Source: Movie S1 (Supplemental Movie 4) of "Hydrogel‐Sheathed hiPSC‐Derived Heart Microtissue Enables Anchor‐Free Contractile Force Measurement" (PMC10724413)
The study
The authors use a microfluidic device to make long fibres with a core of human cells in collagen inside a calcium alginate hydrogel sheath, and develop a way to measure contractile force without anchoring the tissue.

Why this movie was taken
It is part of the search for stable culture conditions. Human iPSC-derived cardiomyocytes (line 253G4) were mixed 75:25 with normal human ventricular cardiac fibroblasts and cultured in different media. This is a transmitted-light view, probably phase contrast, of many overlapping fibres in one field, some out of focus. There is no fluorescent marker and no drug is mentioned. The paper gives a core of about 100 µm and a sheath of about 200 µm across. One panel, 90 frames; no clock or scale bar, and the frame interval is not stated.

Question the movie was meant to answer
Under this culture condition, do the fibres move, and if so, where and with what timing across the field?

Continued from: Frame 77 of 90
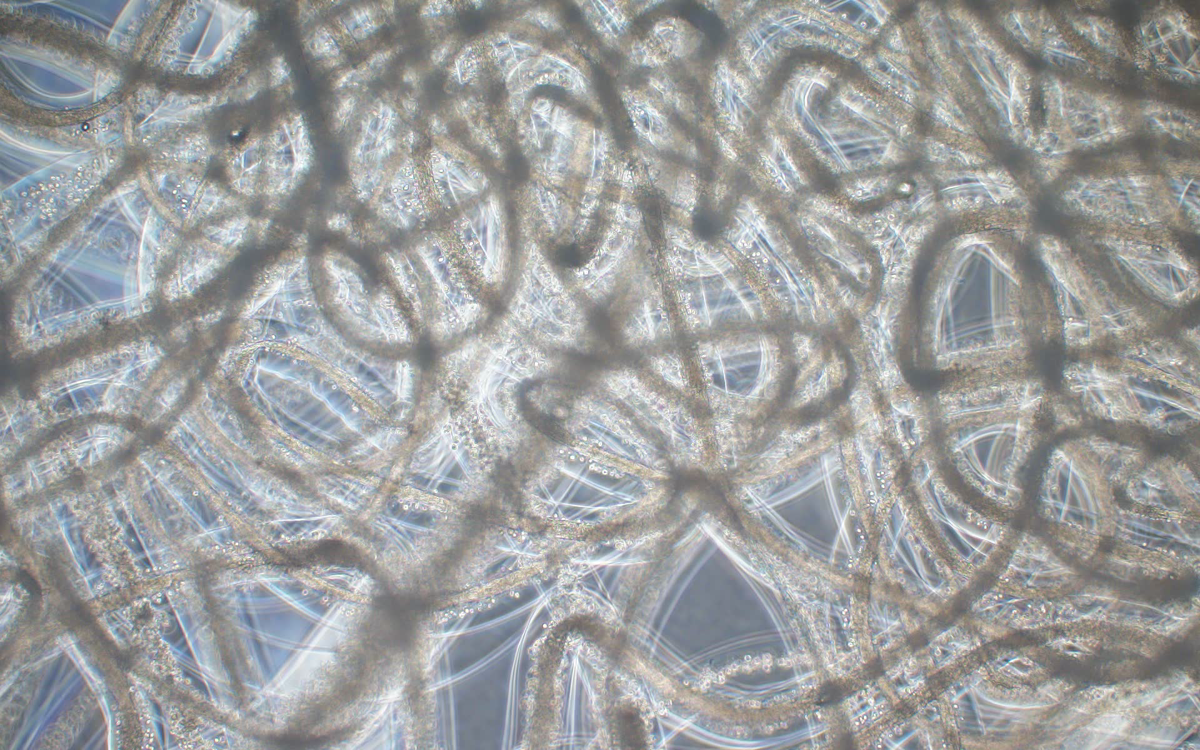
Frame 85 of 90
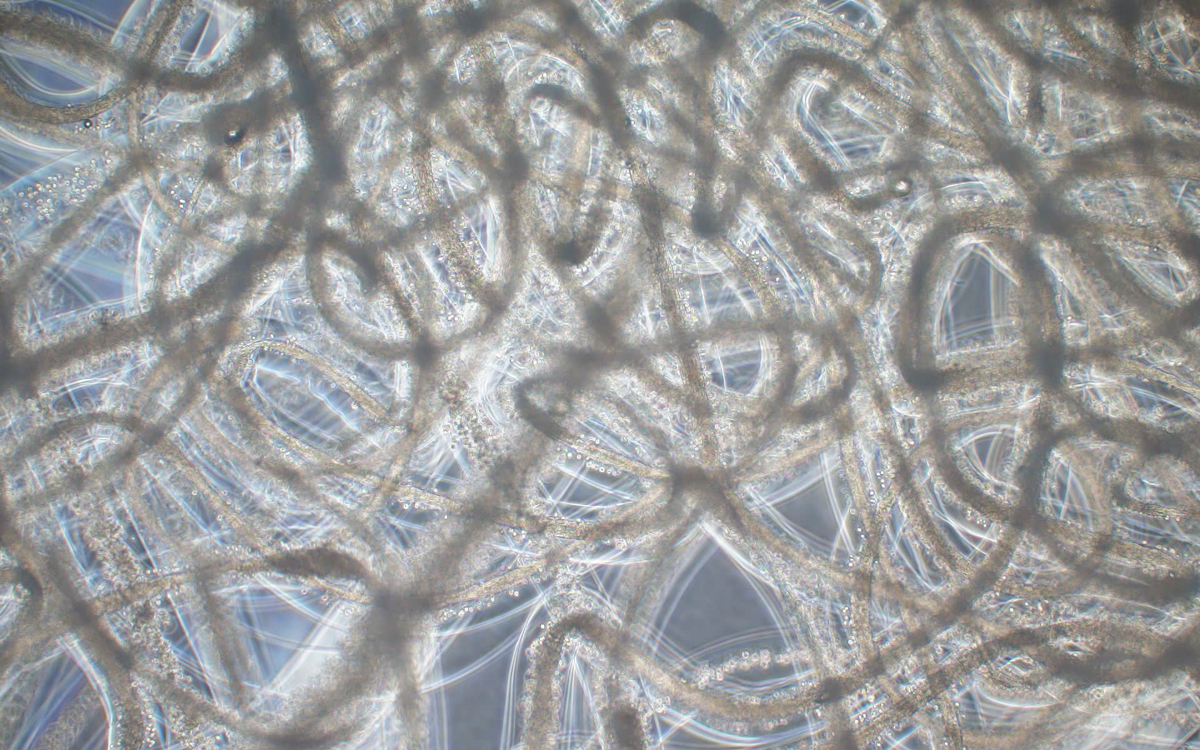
The arched core beside the open gap contracts again. Its thick stretch keeps nearly the same shape until frame 82, then drops into the gap, reaching about a third of a core's width by frame 85 and still moving. It flattens toward the inside of its curve as before, while the oval loop stays nearly in place and the dark junction shifts less. Its first twitch began after frame 21, so about 61 frames separate the two. The same abrupt onset at the same place makes active shortening the best explanation, although a tug from a touching fibre could look similar.

The pile of fibres below the dark junction moves with it, probably dragged. Elsewhere the bright body near the large loop is drawn toward the middle of the culture at frames 82 to 83, and a tight bend above the central junction moves a frame or two later, as in their earlier twitches. The outermost small body is also pulled inward slightly. The long thick core stays relaxed. This core therefore beats much less often than the thick core, on a rhythm of its own.

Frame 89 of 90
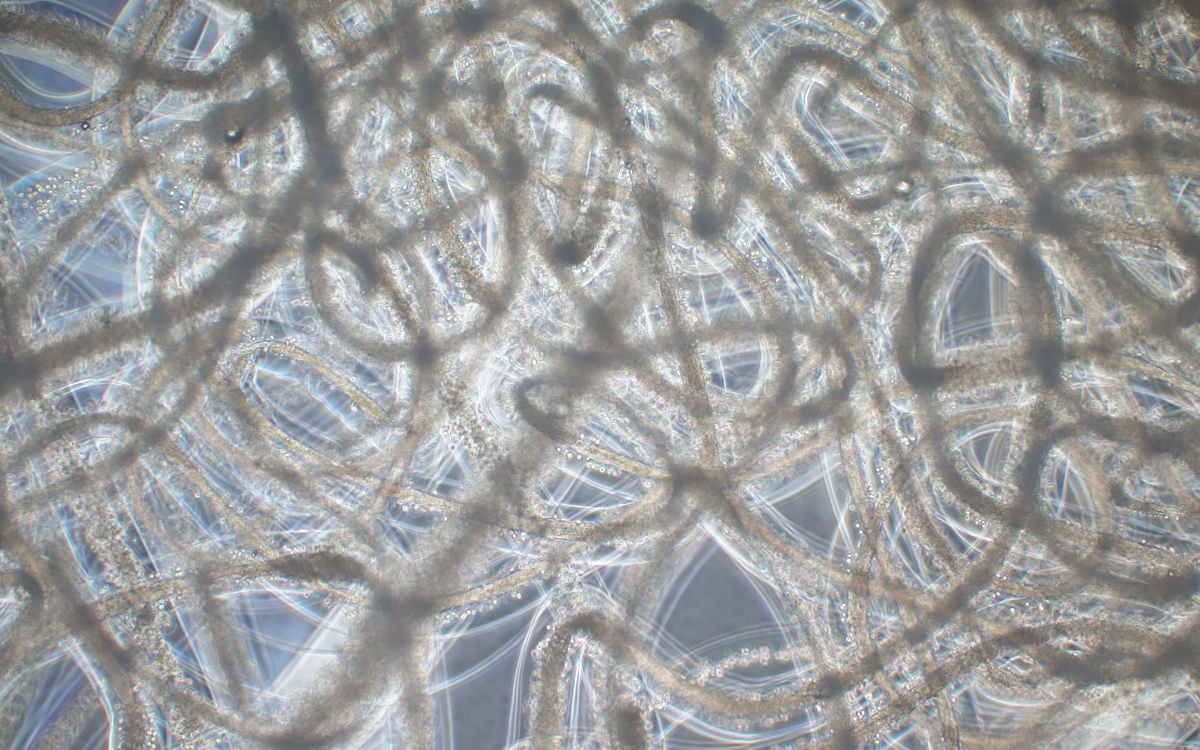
Several fibres contract in this short interval, each at its own moment. The bent core below the central junction jerks toward the large loop at frames 86 to 87, by about a fifth of a core's width, and the crossing core and its continuation follow about two frames later. This is the fifth beat in which these stretches keep that order, so they are probably one linked tissue. The long thick core begins its fourth stroke at about frame 88, away from the oval loop again.

The arched core sinks to its deepest point near frames 87 to 88, by nearly half of its width in all, and has just started to rise. Its second bend is therefore also turning into a recoil. The fibre beside the outermost small body relaxes, and that body returns toward the near edge.

The strokes overlap here without starting together. The thick core, the arched core and the linked pair have contracted after different intervals, so their near coincidence is probably chance.

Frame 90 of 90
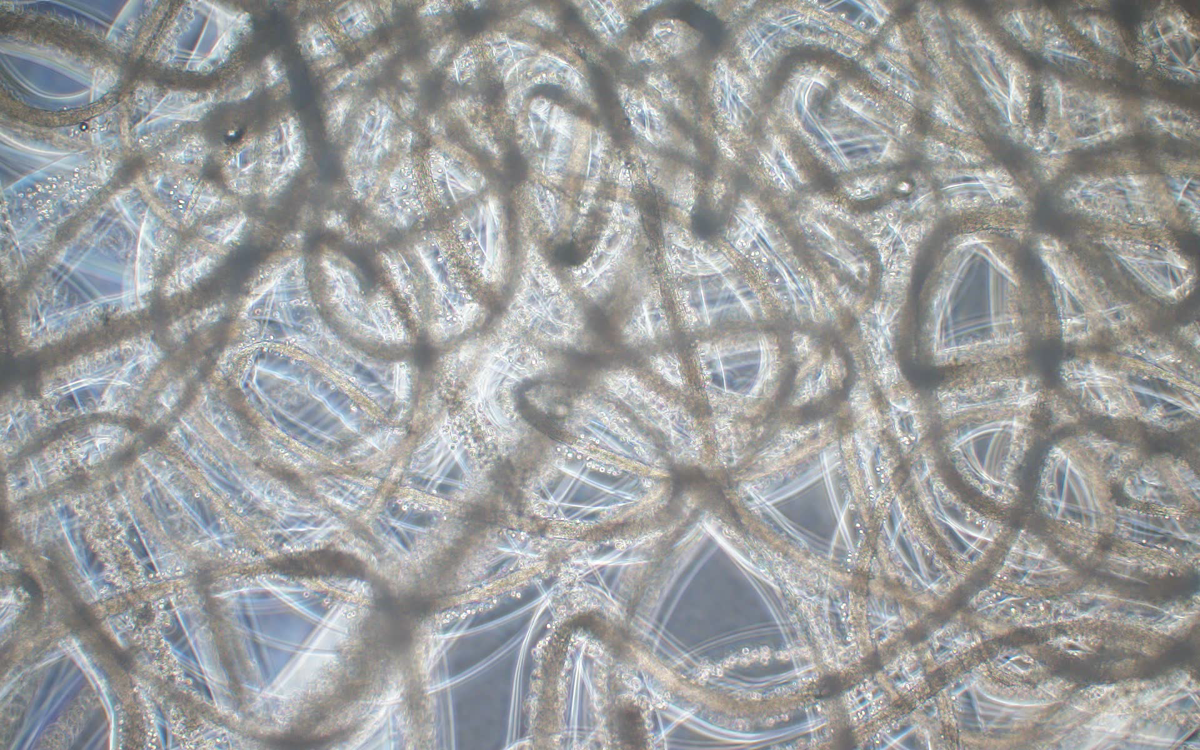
The fibres are still moving in this last step. The long thick core continues its fourth stroke away from the oval loop, and the crossing core in the large loop and its continuation move farther toward the arch, each by up to a tenth of a core's width. The arched core rises out of the gap by about the same amount, so its second bend is clearly reversing, as its first did. The granular core within the rounded loops and the central junction hold their places.

The movie ends with some cores contracting and another relaxing. Over its length, individual cores have repeated brief strokes toward the inside of their own curves, followed by recoil, which is best explained by cardiomyocyte contraction. The rhythm belongs to each fibre or linked stretch, and no beat is shared across the tangle. Because the frame interval is unknown, these rhythms can be compared with one another but not given as a rate.

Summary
Each fibre holds cardiomyocytes and fibroblasts in a collagen core within an alginate sheath. Cores were already mostly continuous but unevenly compacted at frame 1. Several then twitch repeatedly. Each stroke takes a few frames, carries a curved core toward the inside of its own bend by about a fifth to nearly half of its width, and is followed by recoil that is usually slower. This is what shortening of an unanchored core held by its contacts should do. The long thick core contracts from about frames 13, 39, 65 and 88. The arched core flattens from 21 and 82. The core descending from the central junction twitches at 5 to 9 and 59 to 62. The granular core contracts once, from 42, and recovers by 50. The bent core below the central junction contracts near 15, 36, 51, 66 and 87, and the crossing core in the large loop follows each time. Small bodies and neighbouring loops are mostly carried along. Sharpness is steady across the field, so focus does not explain the movement.

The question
Yes, the fibres move, and in several of them the movement is a repeated beat. Timing differs between fibres: about 23 to 26 frames between strokes of the long thick core, about 15 to 21 for the bent and crossing cores, about 54 for the descending core and about 61 for the arched core. The last two rest on a single repeat each. Within a core, strokes are nearly simultaneous along the visible length, but the tangle as a whole does not beat together. In other work, human engineered heart tissue beats spontaneously and regularly (PMC3197640). A rate cannot be given here, because the frame interval is unknown and time may be missing just before frames 2, 41 and 71. The movie records motion only, so electrical activity is inferred.

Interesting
1. The bent core and the crossing core lie far apart, yet share five beats with the crossing core about one to three frames later. They may be stretches of one long fibre with slow conduction, or joined by a mechanical pull. In other cultures, more fibroblasts between cardiomyocytes slowed propagation (PMC3123623). Confidence in the shared rhythm is high, in its cause low. Calcium imaging along a traced fibre, repeated with blebbistatin to stop the pull, would separate these.

2. Fibres in contact keep different rhythms. The sheaths probably pass tension but not action potentials, so each core follows its own pacemaker. The oval loop moves slightly with the long thick core at frames 41 and 67 without a beat of matching size. Confidence is moderate. Pacing one isolated core while imaging calcium in its neighbour would test it.

3. The granular core, with round cells along its margin, contracts visibly only once. Uneven incorporation may weaken coupling or make it hard to excite, or its interval may simply be longer than the movie. The single event is clear, its cause a guess. A longer recording, with viability dye and connexin 43 and troponin staining, would help.

